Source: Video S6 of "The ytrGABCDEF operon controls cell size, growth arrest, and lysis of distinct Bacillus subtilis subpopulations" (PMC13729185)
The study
The authors compare B. subtilis strains lacking all or parts of the ytrGABCDEF operon, which encodes putative ABC transporter components, at different temperatures by microscopy. ytrA encodes the operon's repressor, so deleting it makes the remaining genes constitutively expressed. ytrC and ytrD encode transmembrane channel proteins.

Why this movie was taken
It is one of a set of timelapses of the wild type and several ytr mutants. This one shows strain BLMS3 (ΔytrACD), which constitutively expresses the operon without ytrC and ytrD. Overnight cultures grown at 37°C were diluted, grown at 24°C for 4 h, readjusted to OD600 0.05 and spotted on a 1.2% agarose/10% LB pad, then filmed at 24°C. Single panel, phase contrast only (100x objective), with no fluorescent marker; phase density gives insight into loss of cell content. One image every 5 min for 6 h (73 frames). Field of view 134.5 µm (1200 pixels, about 0.11 µm per pixel). No clock or scale bar is printed.

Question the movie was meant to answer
How do individual cells of this mutant behave over several hours at 24°C, in growth, division, shape and phase appearance?

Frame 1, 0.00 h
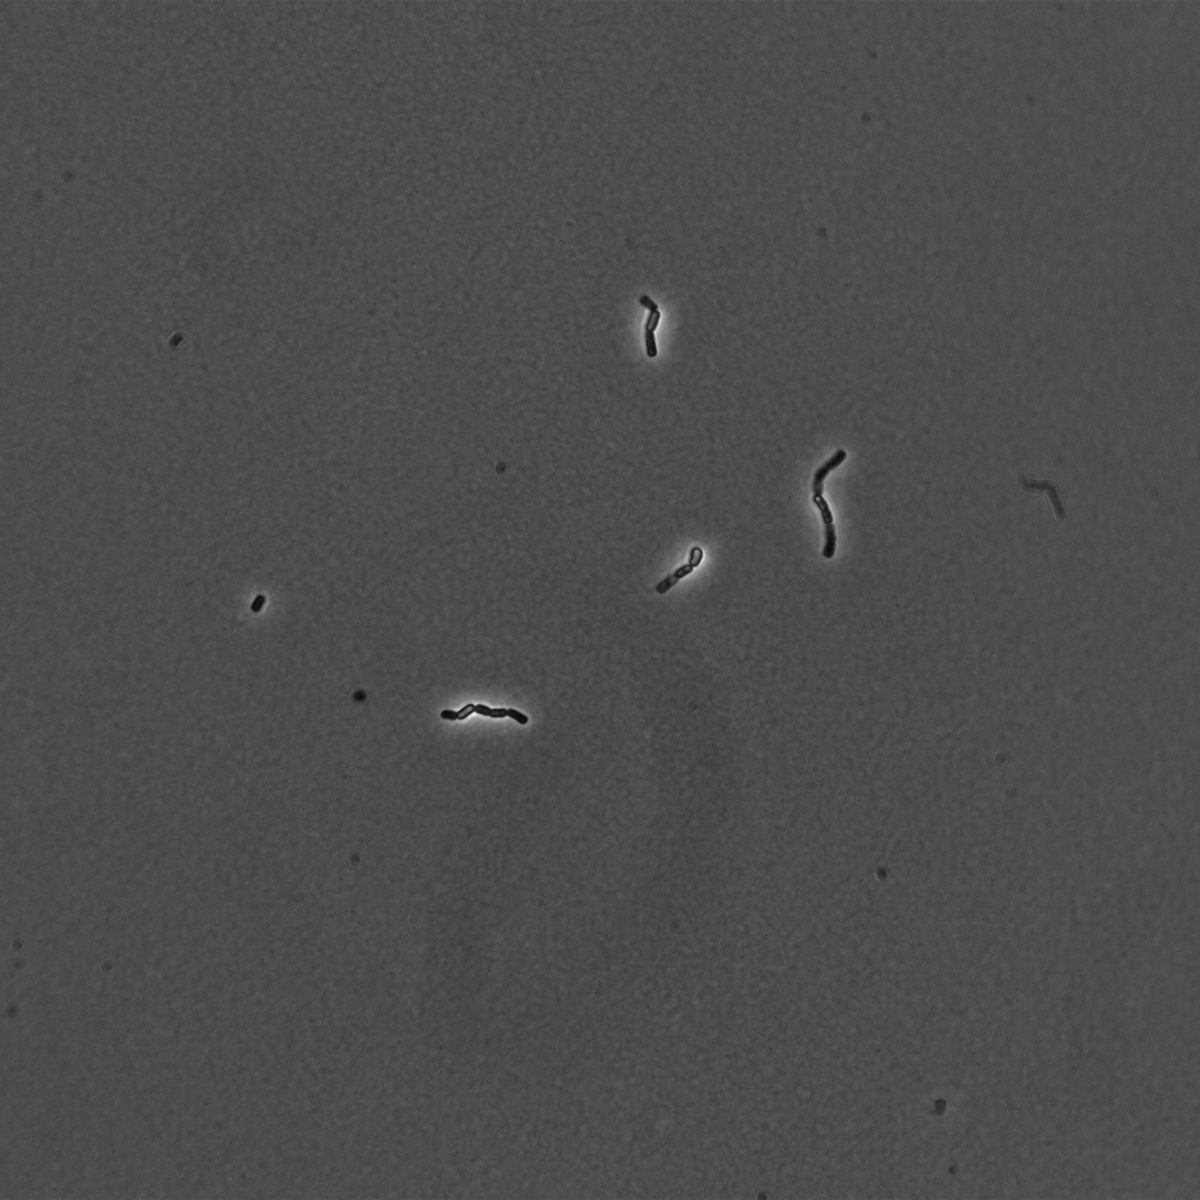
These Bacillus subtilis rods sit mostly in four short chains of about three to six cells, siblings that have divided but not parted, plus one solitary dense rod only about 2 µm long. A growing rod holds dense cytoplasm under turgor inside thick peptidoglycan, inserts wall along its sides and divides at mid-cell. In BLMS3, loss of YtrA should leave YtrG, YtrB, YtrE and YtrF constantly made without the channels YtrC and YtrD; if the operon builds two complexes, YtrB2CD and YtrE2F2, only the second could assemble. In other work, such partial expression gives non-growing, lysis-prone "small cells" after a shift from 37 to 24°C (PMC13729164), and related mutants have thicker walls (PMC8060467).

The chains mix three states. Many cells are evenly phase-dark, with a full cytoplasm. Others have bright centres and strong halos: a swollen teardrop end cell, the middle cell of a hooked chain and the second cell of a five-cell chain. The teardrop's centre outshines the medium, which an emptied cell should not do, so these are probably unusually dense or thick cells whose phase signal reverses. A third group is grey with weak halos, including the teardrop chain's far end cell and a compartment at the longest chain's central bend; these have probably lost contents before filming. The teardrop's shape suggests earlier wall damage.

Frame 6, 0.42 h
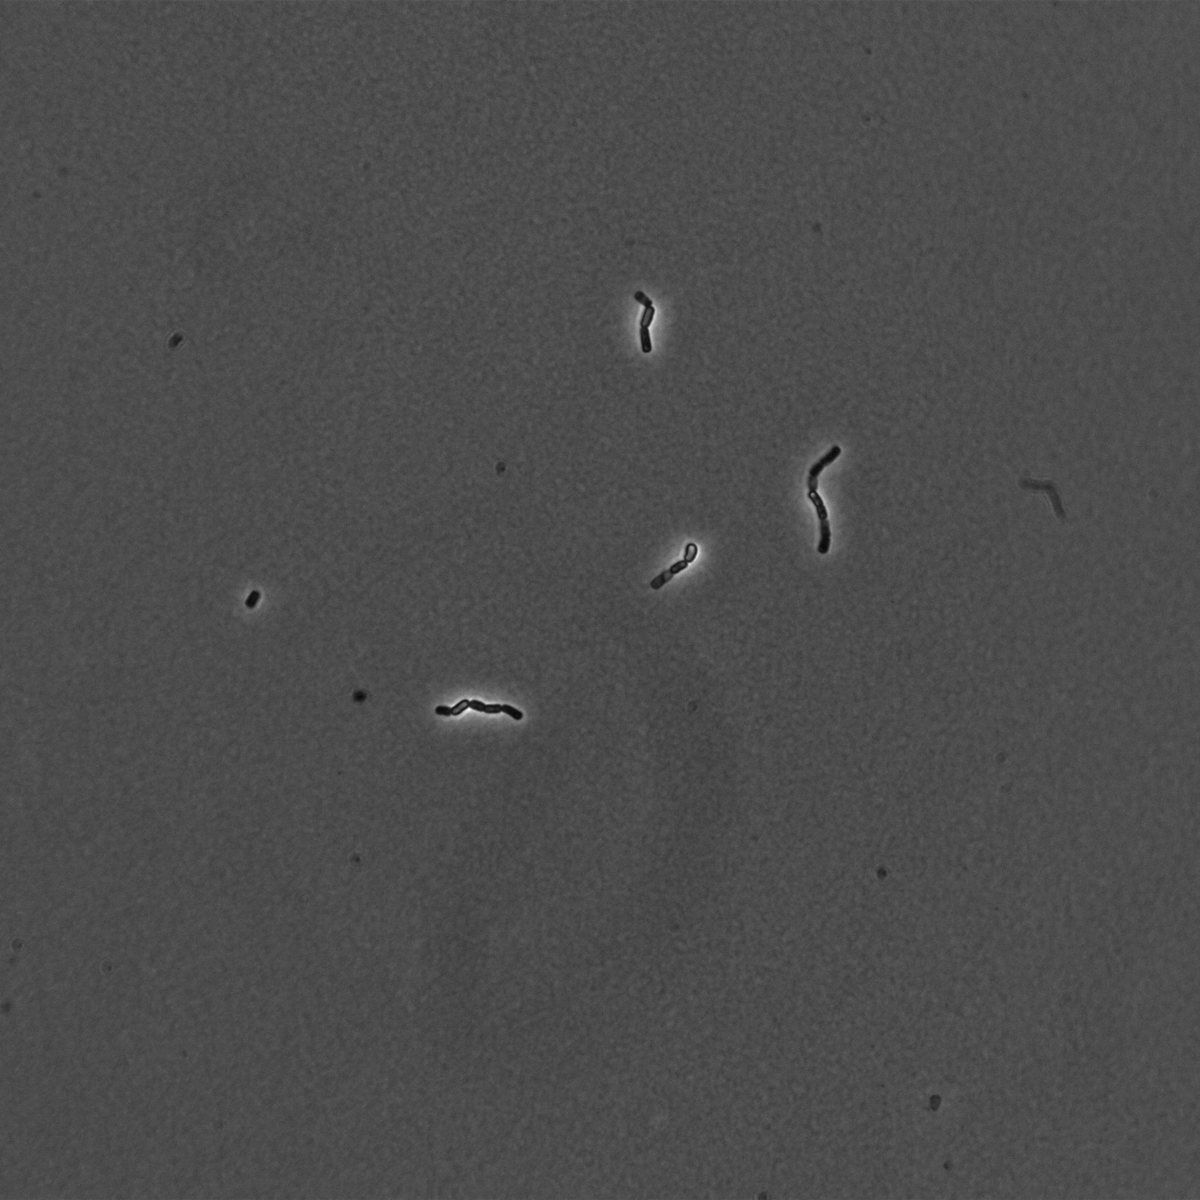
The BLMS3 cells are not measurably growing: over 25 min the longest, hooked and five-cell chains and the solitary rod keep their lengths within a few per cent, and no cell divides or bursts. Wild-type cells prepared and filmed in the same study add nearly a fifth to their total length in this time, and cells lacking only YtrA add about a tenth. Wall insertion in BLMS3 therefore seems stalled or very slow. A lag is still possible, because this strain shows a prolonged lag at low temperature in liquid culture (PMC12772383).

No cell is visibly losing its contents. The grey compartment at the longest chain's central bend and the grey end cell of the teardrop chain were already grey at the start and keep the same contrast, so whatever emptied them probably happened before filming. The dense and bright-centred rods darken very slightly, which may be early settling on the pad or a small focus change. The teardrop stays bright inside its intact outline. The dense cells look sealed, although phase contrast cannot show that they are alive.

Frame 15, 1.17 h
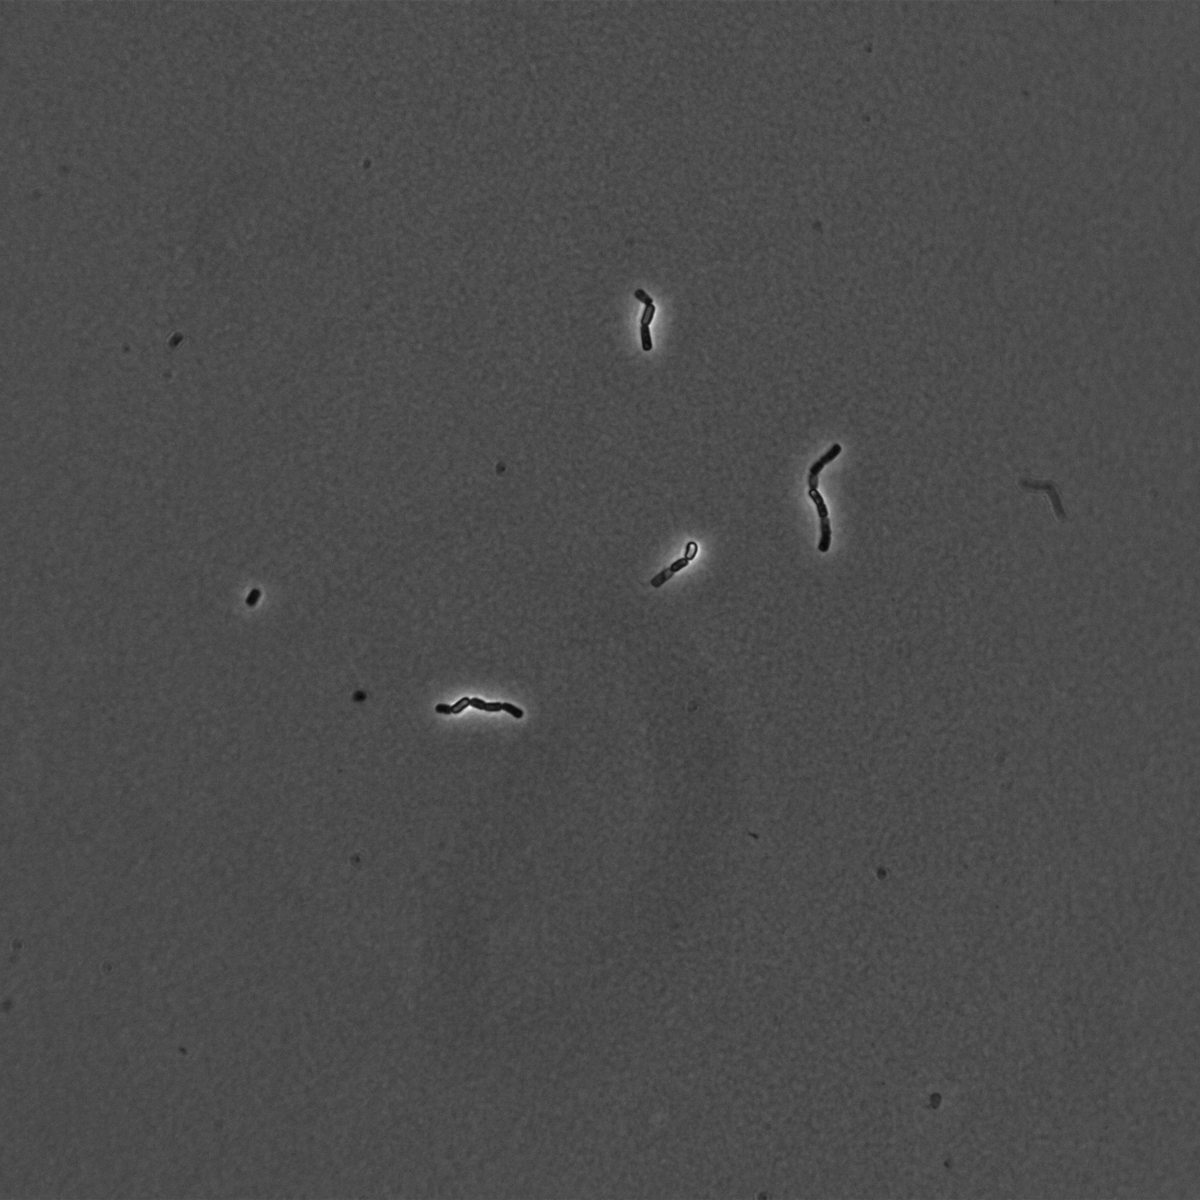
The teardrop cell changes abruptly while the rest of the BLMS3 population stays arrested. Between 0.42 and 0.50 h its centre brightens strongly and its outline shrinks by roughly 5% in both width and length; it then holds that state to 1.17 h. Its neighbours do not brighten with it, so a general focus shift is unlikely. A cell that shrinks while becoming more refractile has most simply lost water faster than solutes, for example through a sudden loss of turgor, though a small tilt of this cell could add to the effect. The wall holds as a shell and nothing bursts.

The chains neither lengthen nor divide over 70 min, whereas wild-type cells in the same assay nearly double their total length. The grey end cell and the other grey compartments keep their contrast, so there is no sign of continuing leakage there. The bright pole beside the longest chain's central bend and the cell next to the teardrop darken slowly. This could be gradual water uptake, solute loss or settling, and it is not growth.

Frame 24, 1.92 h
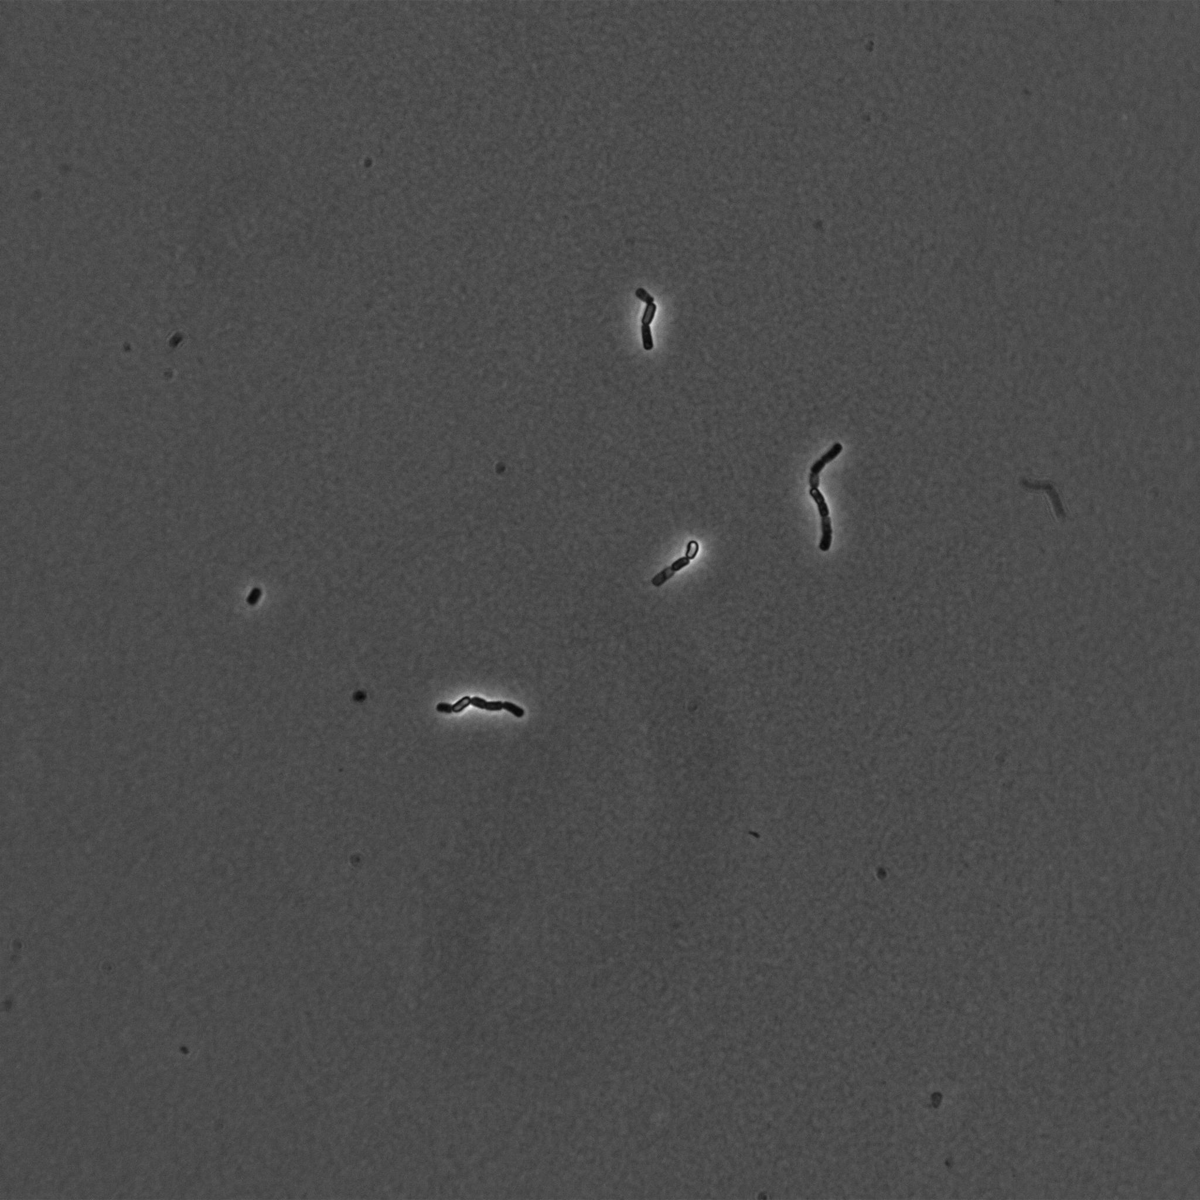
The BLMS3 cells still show no net growth nearly two hours onto the pad: each chain keeps its length, bends and cell count, and no cell divides, separates or bursts. The lower arm of the longest chain is unchanged too. Its short pale band and the dense stretch running to the tip keep the same contrast, so no compartment empties there, and the grey end cell of the teardrop chain is equally steady.

The changes are gradual and confined to dense or bright-centred cells. The bright pole beside the longest chain's central bend dims a little further, and the dense cells next to it and next to the teardrop darken slightly. Because the grey compartments hold steady alongside them, the trend may reflect slow dilution of very dense cytoplasm, but a focal drift that mainly alters bright-centred cells is also possible.

At 1.92 h the second cell of the five-cell chain abruptly turns brighter after slowly dimming until then. Its neighbours do not follow, which suggests an event within that cell, perhaps water loss or a small rotation.

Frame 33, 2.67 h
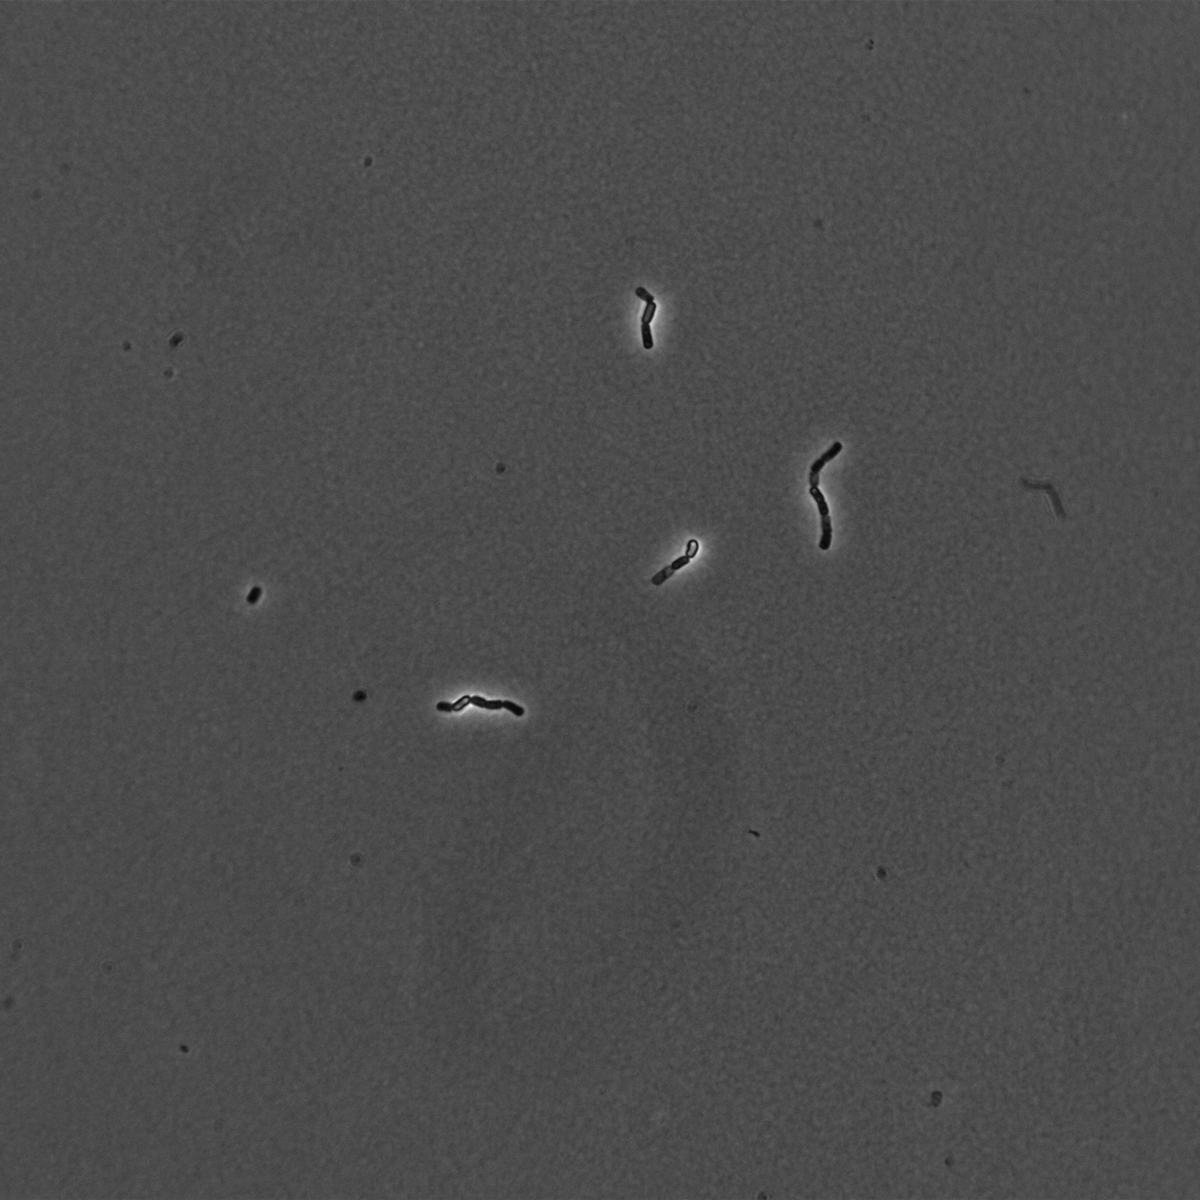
One cell of the five-cell chain finishes a sudden change while the BLMS3 population stays arrested. Its centre brightens further by 2.00 h and then holds steady, with its outline and joints in place. As the cells on either side do not change with it, this is probably a local event: the cell may have become denser by losing water, or turned slightly on the pad. Unlike the teardrop's earlier step, it brings no clear narrowing, so water loss is less certain here.

The teardrop starts to dim from about 2.5 h, after two hours near its brightest, while its shell keeps its shape. The longest chain's lower arm, including its short pale band, and the grey end cell keep their contrast. Damage is not visibly spreading across septa.

No chain lengthens by 2.67 h, and none divides, separates or bursts. Rods adding side wall would push their neighbours or buckle the chain, yet every bend is preserved. Death, dormancy, blocked wall or energy metabolism and a very long lag could all look like this; in this study's movie of the ΔytrABE mutant, some idle cells begin to grow only after hours.

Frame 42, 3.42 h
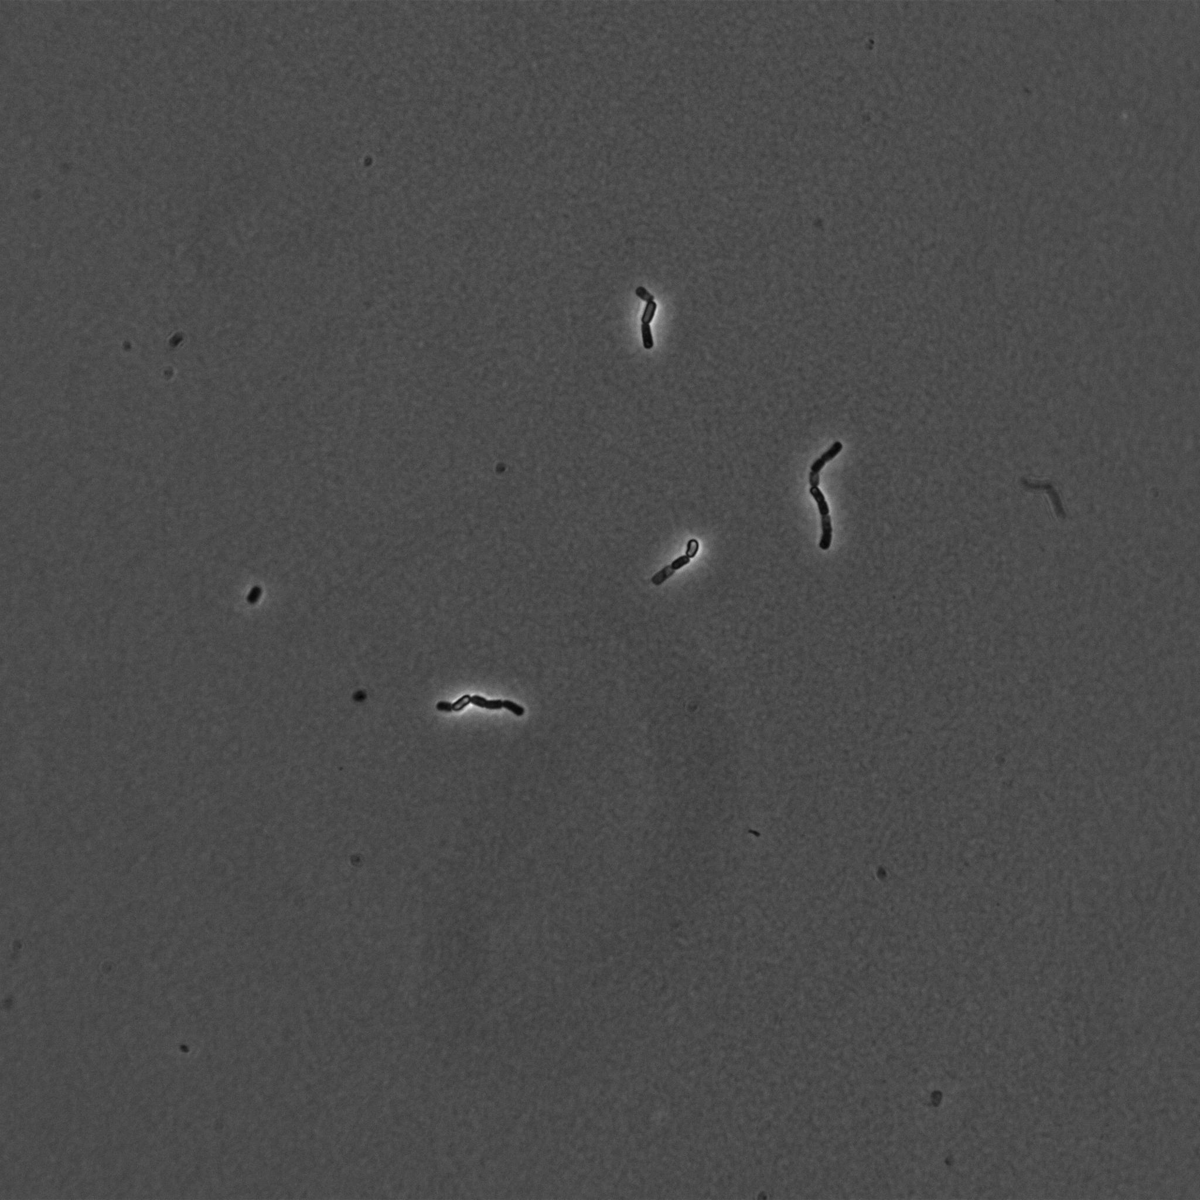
A short compartment in the hooked chain empties suddenly, the clearest loss of cell content so far in this arrested BLMS3 field. Between 2.83 and 2.92 h the dark compartment between the hooked chain's grey end cell and its bright middle cell turns grey within one 5 min interval, and it stays grey without swelling or losing its outline. The bright middle cell and the dense far cell stay unchanged, so a focus shift is unlikely and septa probably confined the loss. In the movie of cells lacking only YtrA, a rod that lyses fades just as abruptly while keeping its shape. Membrane failure inside a wall that still holds is the simplest reading.

This fits other work in which non-growing small cells of ΔytrACD and related mutants are prone to lysis (PMC13729164). Autolysins may take part, since cold promotes autolysis in B. subtilis (PMC12772383), but phase contrast cannot show them. The siblings stay joined, so the septal wall is not cut enough to part them.

The teardrop continues to dim steadily. The grey end cell and the longest chain's lower arm keep their contrast, and no chain lengthens.

